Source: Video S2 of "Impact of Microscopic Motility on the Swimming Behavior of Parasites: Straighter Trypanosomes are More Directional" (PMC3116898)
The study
The authors film single swimming African trypanosomes (Trypanosoma brucei brucei, wild-type bloodstream form, strain Lister 427, from a mixed culture). They follow each cell's centre of mass and body shape to describe how individuals swim and how they differ.

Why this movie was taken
It is one of the example recordings of single-cell swimming used for trajectory analysis. Cells swim in HMI-9 medium between a slide and a coverslip (a quasi two-dimensional setting) at room temperature, with no chemical gradient, and dilute enough to avoid contact with neighbours. Transmitted light, 20x objective, no fluorescent marker; grey levels are optical contrast only. The sample is slightly out of focus to raise contrast, and the background has been subtracted. Single panel; no track is drawn. Recorded at 7 frames per second (about 0.14 s apart), displayed at 10 Hz; the file contains many repeated frames (about 480 distinct of 2400), so the exact real duration is unsure. No scale bar or clock is visible in the first and last frames.

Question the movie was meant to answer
How do this cell's position, orientation and body shape change over time as it swims?

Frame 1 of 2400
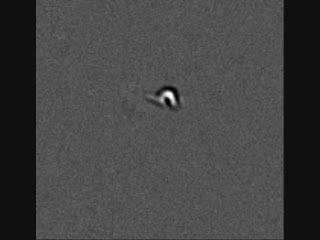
The system is one bloodstream-form trypanosome, a slender cell driven by a single flagellum. From other work, the flagellum leaves its pocket near the posterior end and runs along the body, held by the flagellum attachment zone, to a short free tip at the anterior. Dynein-driven waves usually travel from tip to base, pulling the cell flagellar end first, while reversed waves tend to make it tumble and reorient. Beneath the membrane, a corset of microtubules makes the body an elastic rod, so its shape reflects flagellar bending against that stiffness and viscous drag. Inertia is negligible at this scale, so the cell moves only while it keeps deforming. With no gradient or neighbours, changes in course should come mainly from the cell itself. The movie asks how shape and heading relate to travel; at 7 frames per second, individual beats, at roughly 10 to 20 Hz, will be poorly resolved.

Here the cell is sharply bent, its thicker body arched into a hairpin with a thin, fainter extension on one side. That extension is probably the tapered anterior with its flagellum, although tilt out of focus could also weaken its contrast. Such folding suits turning or tumbling better than straight, persistent swimming, but one frame cannot show direction or motion.

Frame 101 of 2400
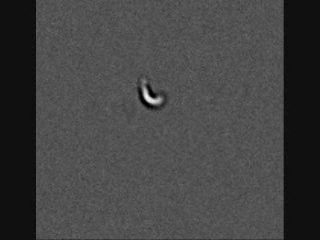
The trypanosome is reshaping itself vigorously but travelling little. It opens its hairpin, bends into an arch, then curves the opposite way, straightens briefly and ends as a smooth C. Over the first half its centre stays almost in place; afterwards it shifts by roughly half a body length toward the thin end. The thin end swings from one side of the body axis to the other while the blunt end keeps trailing. This supports the earlier reading of the thin end as the flagellar anterior, and fits tip-to-base waves pulling the cell, though the waves themselves are not resolved.

The rapid opening shows that the hairpin was a transient bend in a flexible body. The reversed curvature could be a new flagellar bend or a bent body rolling about its long axis, which a projection cannot separate. Probably the beat's thrust is first spent on reorientation, with forward pull appearing once the body unfolds; this short stretch only suggests that link.

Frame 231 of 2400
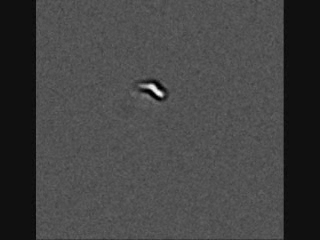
The trypanosome is still turning and reshaping with almost no net travel. Its thin flagellar end flicks to one side, crosses back and settles pointing well away from its earlier direction, while its centre drifts by only about a quarter of a body length. The body goes from a C through a compact, foreshortened hook to a nearly straight front with a curled rear, then an arch, and ends as a shallow S.

The blunt end also swings and curls from side to side, so it does not simply trail as I said earlier, and it is probably not stuck to the glass. The cell probably passed many beats in this interval, so the limit seems to be directed thrust, not activity. Alternating wave directions could cancel forward pull; continued bending and rolling of a folded body could do the same, and neither is resolved. Extending the front brought only a slight advance, so unfolding alone does not ensure a run.

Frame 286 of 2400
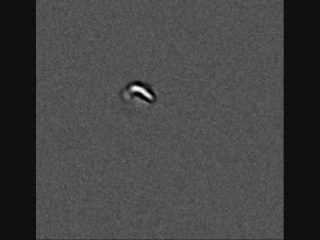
The trypanosome now converts some of its beating into a modest but steady advance, thin end first. Its centre moves about a third to two-fifths of a body length along one course while the blunt end keeps roughly the same bearing. The front does most of the reshaping: the shallow S gives way to a hook, which deepens into a broad arch, folds into a compact zigzag, and reopens as a gentler arch with a faint, hooked tip.

The advance continues through the arched and compact shapes, so a bent body does not prevent travel, which weakens my earlier link between unfolding and forward pull. Probably tip-to-base waves now dominate enough to pull the cell, although the waves remain unresolved. Just before the final arch, the body looks short and its thin front disappears from view. The front was probably folded over the body or tilted out of focus, since it soon reappears; either fits bending in three dimensions, perhaps with rolling.

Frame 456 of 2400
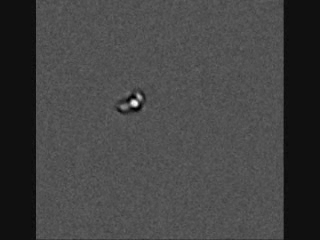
The trypanosome breaks off its steady course to turn, then partly turns back, drifting only about a third to two-fifths of a body length. At first it holds its arch with almost no travel while the blunt end begins to curl. The whole body then swings roughly a quarter turn and nearly straightens, before the thin front sweeps back close to its earlier bearing, leaving a sharp kink behind it. Because both ends change bearing, the mid-interval turn is a true reorientation of the cell, not just a flick of the tip.

Most of the drift comes after the turn and broadly follows the thin end, which still fits tip-to-base waves pulling from the front. The compact bright spot at the kink is probably body tilted along the light path or overlapping itself, supporting three-dimensional bending. Sideways thrust from a bent flagellum or a spell of reversed waves could have caused the turn; the frames cannot tell which.

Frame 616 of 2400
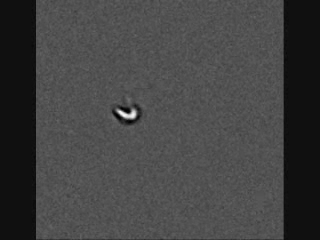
The trypanosome makes a two-step turn almost on the spot, nearly reversing its heading. The kinked body compacts and its front swings through about a quarter turn in one to two seconds. Then, for roughly five seconds, the cell holds nearly the same bearing while the front flexes to alternate sides of a steady rear, passing through hooked, nearly straight and gently curved shapes. Only at the end does the front sweep over again in the original sense, folding back into a hairpin with a faint tip.

The centre drifts about a third of a body length in two short spells, one after the first turn and one as the front folds. Some of the last shift is apparent, because the folded front contributes little contrast. Straightening again brings no run, so shape alone does not predict travel.

Thermal rotation of so long a cell should be only a few degrees over several seconds, so the beat must drive both swings. During the plateau, alternating bends probably cancel each other's turning; a bend kept on one side would let it add up. Reversed waves remain possible but unresolved.

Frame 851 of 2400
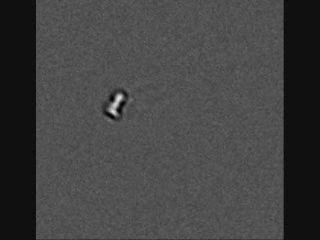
The trypanosome circles on the spot, making about one and a half turns in one sense over roughly eight seconds, then swings back by nearly half a turn. The hairpin opens to a C, an arch and a hook, each rotated further round, with the faint flagellar front usually leading toward the concave side and the rear following. The tight ring later in the series is this curved cell curled most strongly. The return swing comes as the bend changes to the other side, and again the front turns toward the concavity. This fits tip-to-base waves pulling a bent cell round its own arc, with the side of the bend setting the sense.

During the first full turn the centre ends almost where it began, so travel along the curve cancels. It then shifts by up to a third of a body length at a time, mostly where the tip points, with some drift toward the convex flank. At the end the body looks short, with a crossbar opposite the faint tip; that is probably a curled or tilted rear. The cell is swimming throughout, but its path keeps closing on itself.

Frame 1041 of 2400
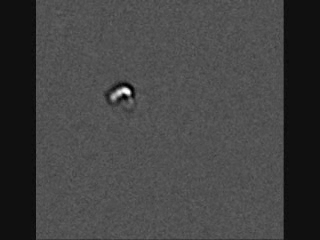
The trypanosome stops circling and keeps its bearing to within about a quarter turn for nine seconds, bending first to one side and then to the other. The faint flagellar front hooks to one side for roughly three and a half seconds, reaches over to the opposite side for a similar time, then switches back. The changes pass through short or nearly straight bodies, which fits either a new bend or a slow roll about the long axis. Turns to opposite sides could then cancel, yet each one-sided bend lasts seconds without carrying the cell round, so curvature alone does not set the turning.

The centre stays almost in place at first, even slipping slightly toward its rear, then advances about a third of a body length. That advance is mostly toward the tip, with some sideways drift toward the convex flank, and fits tip-to-base waves pulling along the body axis. The small slip could be a spell of reversed waves, although foreshortening could mimic it. In the final arch the tip has curled back, so it no longer shows the course just taken.

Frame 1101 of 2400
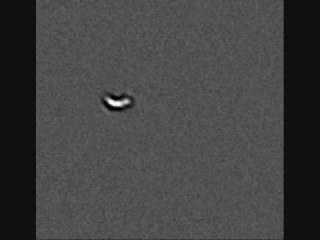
The trypanosome stays folded and almost stationary, then opens and turns sharply. Its arch first collapses into a compact body with a forked end, then shortens to a stubby rod, little more than half its final projected length. Since the cell cannot shorten like that, it must be folded or steeply tilted. Its centre shifts clearly only as the body lengthens again, by about a quarter to a third of a body length, starting toward the faint tip and fitting a brief pull from the flagellar front.

The cell then passes from nearly straight to an open U lying almost crosswise within about half a second. A fast turn is plausible because a compact body meets much less rotational drag, but a tilted body swinging into the focal plane would exaggerate it. The faint tip is lost in the final U, so which end leads is less clear.

The fork lies opposite the faint tip, like the earlier crossbar, so it too is probably a curled or tilted rear.

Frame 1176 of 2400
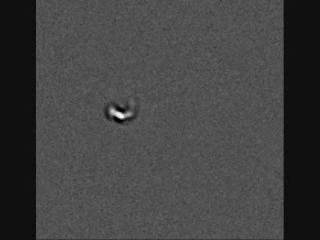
The trypanosome swings its front one way, then makes another steady half turn back, this time while keeping much the same bend. It first flips its U into an arch within about half a second, either through a new bend or by rolling. The faint flagellar tip then sweeps in one direction for about three seconds, with the blunt end turning in the same sense, so the curved body rotates largely as a unit and ends as a U with its tip raised, close to its bearing at the start. The concave side leads the turn, as expected if tip-to-base waves pull a curved cell along its own arc; a held bend or an asymmetric beat would probably steer it this way.

The centre shifts by roughly a third of a body length, most of it toward the tip as the half turn begins. The last step includes some drift toward the convex flank, which a bent flagellum pushing partly sideways, or folding that shifts the apparent centre, could explain. Midway, the body shortens and its rear looks forked while the faint tip lies at the opposite end, so the fork is probably a curled rear.

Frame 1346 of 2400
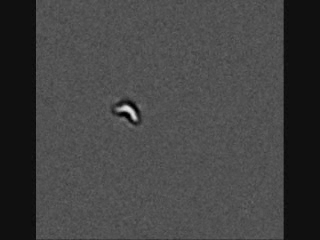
The trypanosome mostly stops turning and bends to alternate sides of a roughly constant axis. Its thin front moves from the raised U, through a nearly straight body, into an arch on the opposite side, then returns to a U and, through a compact zigzag, to an arch again. The blunt end seems to keep much the same bearing until the last step. This weakens the idea of a long-held bend steering continuous rotation: turns to opposite sides could now cancel. Rolling of a curved body about its long axis could produce the same alternation. The flips shown are much slower than expected beats, so they probably sample many beats or a slower roll.

The centre first slips slightly toward the rear, then advances by about two-fifths of a body length, roughly where the flagellar tip had pointed, fitting tip-to-base waves pulling the front. In the final arch both ends look similarly thick, so which end leads is less certain.

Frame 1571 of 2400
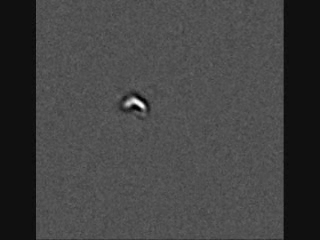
The trypanosome swings its axis round and partly back, and its beating first carries it one way, then further in nearly the opposite direction. It shortens from an arch into a club and then into two bright lobes. These rejoin as one body, so they are probably parts of a twisted or folded cell separated by a tilted stretch, not two cells.

The cell then opens through an L into a U and drifts by about a third of a body length, more toward its convex flank than along the faint tip. As the flagellar front swings up and hooks over, the centre reverses and travels about two-thirds of a body length, roughly where the tip of the U had pointed. That stronger move fits a brief spell of tip-to-base pulling.

The cell ends in an arch much like its starting one, only about a third of a body length away: reorientation between pushes makes successive movements largely cancel. Reversed waves could contribute to the first drift, but remain unresolved.

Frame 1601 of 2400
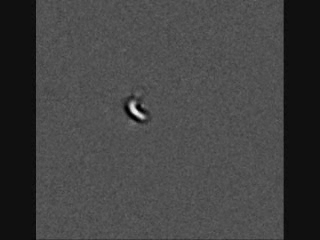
The trypanosome makes a fast, one-way spin, turning through a little more than half a circle while keeping its bend on the same side. The faint flagellar tip sweeps round toward the concave side and the blunt end follows in the same sense, so the arch passes through an upright C into a U and then an L, rotating largely as a unit. Counting recorded frames, this takes about 1.4 seconds, far too fast for thermal rotation and long enough for many beats.

This strengthens the held-bend idea that the alternating bends had weakened: tip-to-base waves would probably pull the curved cell round its own tight arc. A rolling body should instead swap its curvature from side to side, which is not seen here.

The centre shifts only about a fifth of a body length, mostly as the U forms, so thrust becomes rotation rather than travel. At the end, the body opens and the turn slows, with the tip swinging slightly outward.

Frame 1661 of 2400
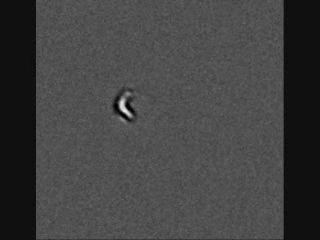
The trypanosome stops spinning and spends nearly three seconds, counting recorded frames, flexing around a steady axis. The blunt rear keeps much the same bearing while the flagellar front does most of the reshaping. The L kinks, shortens into a club with a swollen front, opens to a nearly straight rod and bends again to the same side. The swelling is probably the front folded over the body or tilted out of focus, since the faint tip soon returns.

The centre barely moves at first, then shifts by about a third of a body length, over half of it in the last step as the front extends and hooks over. The cell moves away from its rear and partly toward its convex flank, not straight toward the hooked tip, so thrust along the rear body plus a sideways push fits better than simple tip-first pulling.

An L and then a kinked shape each recur about two seconds apart, which could reflect slow rolling or sparsely sampled fast beats. The bend is shallow for much of this pause and tightens only at its end, so loss of curvature probably helped stop the spin.

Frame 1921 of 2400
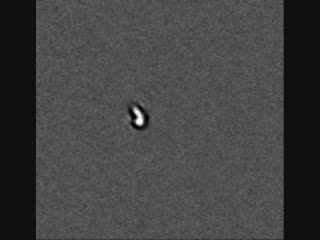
The trypanosome now circles repeatedly: in about twelve seconds, counting recorded frames, it makes about four and a half turns, all in the same sense as the earlier fast spin. The faint flagellar front hooks over the concave side and leads while the rear follows, so arch, C, U and L recur in order, roughly every two to two and a half seconds. After nearly two turns the body opens and wobbles for about two seconds, and the turning nearly stops before it resumes.

The centre goes round with the body in small loops about a quarter of a body length across, nearly always moving where the front points. The cell is therefore swimming forward, but along a path that closes on itself, as expected if tip-to-base waves pull a curved body round its own arc. In other work, directed swimmers roll about their long axis some 2-3 times a second (PMC3499580), and modelling shows that without such rotation a curved cell's path can close into futile circles (PMC5308837). Here the bend stays on one side, so rolling is probably weak or suppressed, perhaps by the nearby glass; depth is unresolved.

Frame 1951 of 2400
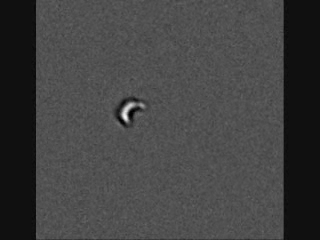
The trypanosome keeps circling, turning through a little more than half a circle in about 1.4 seconds, counting recorded frames. Its front is foreshortened at first, so the short, hooked body passes through a club and a V. A faint loop then appears beside the leading end and is lost, before a thin tip extends from that same end, which shows it to be the flagellar front brought back toward the focal plane.

Both ends sweep the same way and the bend stays on one side, with the front turning toward the concavity, just as in the preceding turns. Tip-to-base waves would probably pull the curved cell round its own arc in this way, and the compact body should also meet less rotational drag. The centre shifts only about a quarter to a third of a body length, curving along with the front, so the beat mainly redirects the cell. The final broad arch shows the front extended; wave direction remains unresolved.

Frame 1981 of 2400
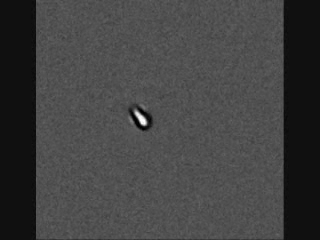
The trypanosome carries its circling through roughly another two-fifths of a turn in about 1.4 seconds, counting recorded frames. The flagellar front turns toward the concave side while the blunt rear swings round behind it, which again fits tip-to-base waves pulling a curved cell along its own arc.

The centre moves throughout, along a short curve, and ends about a third of a body length away. The faint tip shows beneath the front, is lost, then reappears beside a bright knob, probably where the body folds or tilts steeply. As the front extends, the centre travels roughly where the tip points, so here pulling from the front explains the travel well.

The tip then curls toward the concavity and disappears as the cell shortens into a club with a thick leading end. This is probably the front refolding or tilting out of focus, and the centre keeps advancing into this compact shape. The beat waves themselves remain unresolved.

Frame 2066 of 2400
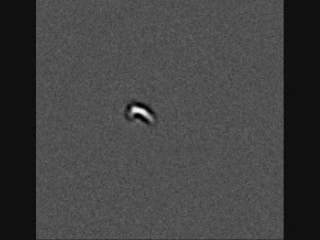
The trypanosome makes nearly one more full turn in the same sense, in a little over two seconds, then stops turning. The club opens into a U with its faint flagellar tip raised, which becomes a C and then an arch. Both ends sweep the same way and the bend keeps its side, with the front leading toward the concavity, which again fits tip-to-base waves pulling a tightly curved body round its own arc rather than rolling.

For nearly two seconds more the blunt rear almost holds its bearing. The front kinks sharply, drops its tip almost at right angles, straightens and arches gently to the same side. Losing the tight curl probably helps end the spin. The centre wanders about a quarter of a body length and mostly comes back, finally moving slightly toward the tip, so almost no net distance is gained.

The tip emerges from the raised end just where a continued turn would carry the front, which supports reading the club's thick leading end as the folded front; it is hard to follow through the club itself.

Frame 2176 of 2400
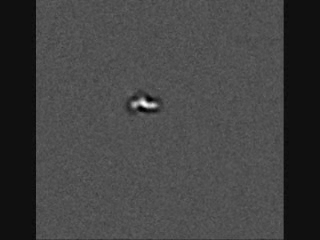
The trypanosome spends most of these five seconds, counting recorded frames, beating almost in place, then turns and makes one short advance. Its arch straightens and becomes a U with the faint flagellar tip raised, while the rear keeps its bearing. The bend has therefore changed side without the cell turning round, through a new bend or a roll, and with this change the long one-way circling does not resume.

For the next two to three seconds the blunt rear stays broadly opposite the tip while the body tightens to a V, becomes a lobed zigzag and reopens as a U. The centre wanders only slightly, so repeated bending in place again yields little travel, and a bend held to one side does not by itself make the cell spin. The lobes suggest bends tilted out of the focal plane.

The cell then swings upright, with its bend changing side again, favouring a roll or a new bend over rigid rotation. Finally it shifts by a fifth to a third of a body length, roughly where the tip pointed, fitting a brief tip-to-base pull. It ends crosswise and kinked, the leading end unclear.

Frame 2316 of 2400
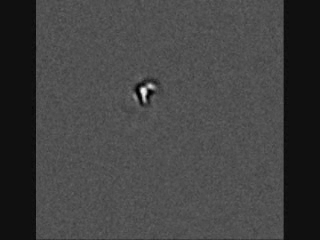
The trypanosome turns onto a new course, then makes a modest, fairly steady advance while its front bends to alternate sides. It first straightens, and the faint flagellar tip emerges hanging to one side. The front then appears on the opposite side while the rear swings round, so the cell's axis turns through about a quarter circle. The changed bend side points to a roll or a new bend, not the held-bend spins seen before. For these three seconds or so, counting recorded frames, the centre mainly wanders.

Over the next three to four seconds the blunt rear mostly trails, and the centre moves about half a body length away from it. The front hooks one way, then the other, straightens and hooks again. Alternating bends probably cancel each other's turning, leaving net pull from unresolved tip-to-base waves; slow rolling would do the same. This supports the earlier steady-axis advance. The bright knob in the final hook is probably a folded or tilted front, though that end is less certain.

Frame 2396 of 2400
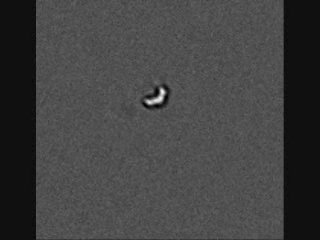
The trypanosome makes one more near-complete turn, in a little over three seconds counting recorded frames, this time in the opposite sense to its long circling. The faint flagellar tip emerges from the end with the knob, supporting that end as the front, while the rear shrinks to a bright spot, probably tilted steeply. The body then passes from arch to arch, each rotated about a quarter turn in the same sense, with the front leading toward the concavity. The turn pauses briefly once the cell has become an L, then resumes.

The bend now lies on the other side of the body, and the sense of turning has changed with it, as expected if tip-to-base waves pull a curved cell round its own arc. The front is unclear in the two middle arches, so the full turn is an inference. The centre traces a small loop, broadly following the turning front, and ends about a third of a body length away. Across the movie, the cell's vigorous beating goes mostly into circling and reorientation with brief, partly cancelling advances: tumbling rather than persistent swimming.

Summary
A trypanosome moves at negligible inertia only by continually bending its elastic body with its flagellum; from other work, tip-to-base waves pull it flagellar end first, and interspersed reversed waves make it tumble (PMC3499580). Each recorded frame appears three times, so at 7 frames per second the movie lasts about 114 seconds. The cell bent and reoriented vigorously throughout but travelled little, never getting further than about 1.6 body lengths from its start. Over about the first 29 seconds it unfolded from a hairpin, made a modest advance near 11–14 seconds, turned in place and ended slightly more than one body length away. From about 29 to 93 seconds it stayed within about one body length. It circled about one and a half times near 29–37 seconds, then mostly held its bearing while bending to alternate sides, with short advances that largely cancelled. From about 74 to 97 seconds it circled about seven times in the opposite sense, with two pauses. Then the bend changed side, the circling stopped, and the cell moved back, most steadily at 107–110 seconds. It ended with a near-full turn in the first sense, about a third of a body length from its starting place. Its behaviour fits tumbling, in which a bent cell often swims round its own arc.

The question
The movie answers this largely. Position is clear: the centre shifts between frames 1 and 616, is almost the same at 616, 1346 and 1951, and by 2396 is back near its start. Shape is clear in projection, passing through hairpin, hook, arch, broad C and L. Orientation can be followed through nearly every recorded frame, although the flagellar tip often fades and some headings rest on continuity. Position follows orientation: in about three quarters of clear one-second displacements the centre moved within 45 degrees of the rear-to-tip direction. Orientation follows shape more loosely: when the cell turned clearly, it turned toward its concave side in more than nine tenths of cases, but it could also hold a bend for seconds without circling (853–929, 2081–2145). Straightening does not guarantee a run (497–609). Individual beats, wave direction, rolling and depth are unresolved, and absolute distances lack a scale.

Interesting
First, the cell circles in runs, about four and a half turns in twelve seconds at 1661–1921, with its bend kept on one side and its centre tracing loops about a quarter of a body length across. Both senses occur, one for each side of the bend (617–785 and 2325–2397 against 1557–2041), so there is no fixed handedness. I am confident of the circling and its link to bend side, less of the cause. Filming above 100 frames per second with a labelled flagellum would show whether wave direction changes between circling and advancing.

Second, the missing ingredient may be roll. In other work, directed swimmers roll about their long axis two to three times a second (PMC3499580), and modelling shows that without such rotation curved cells can follow futile circles (PMC5308837). During the long circling the bend did not swap sides, so roll was probably weak or suppressed, perhaps by the glass. Confidence is moderate; three-dimensional tracking in deeper chambers would test it.

Third, the cell lingers for more than a minute within about a body length, whereas the companion recording of a persistent cell covers roughly nine body lengths net. The confinement is clear; its cause is not. A persistent tumbling state, glass-surface interaction, a stiffer or more bent body, or a cell-cycle or health effect could explain it. Longer tracks and nucleus–kinetoplast staining afterwards would help distinguish them.

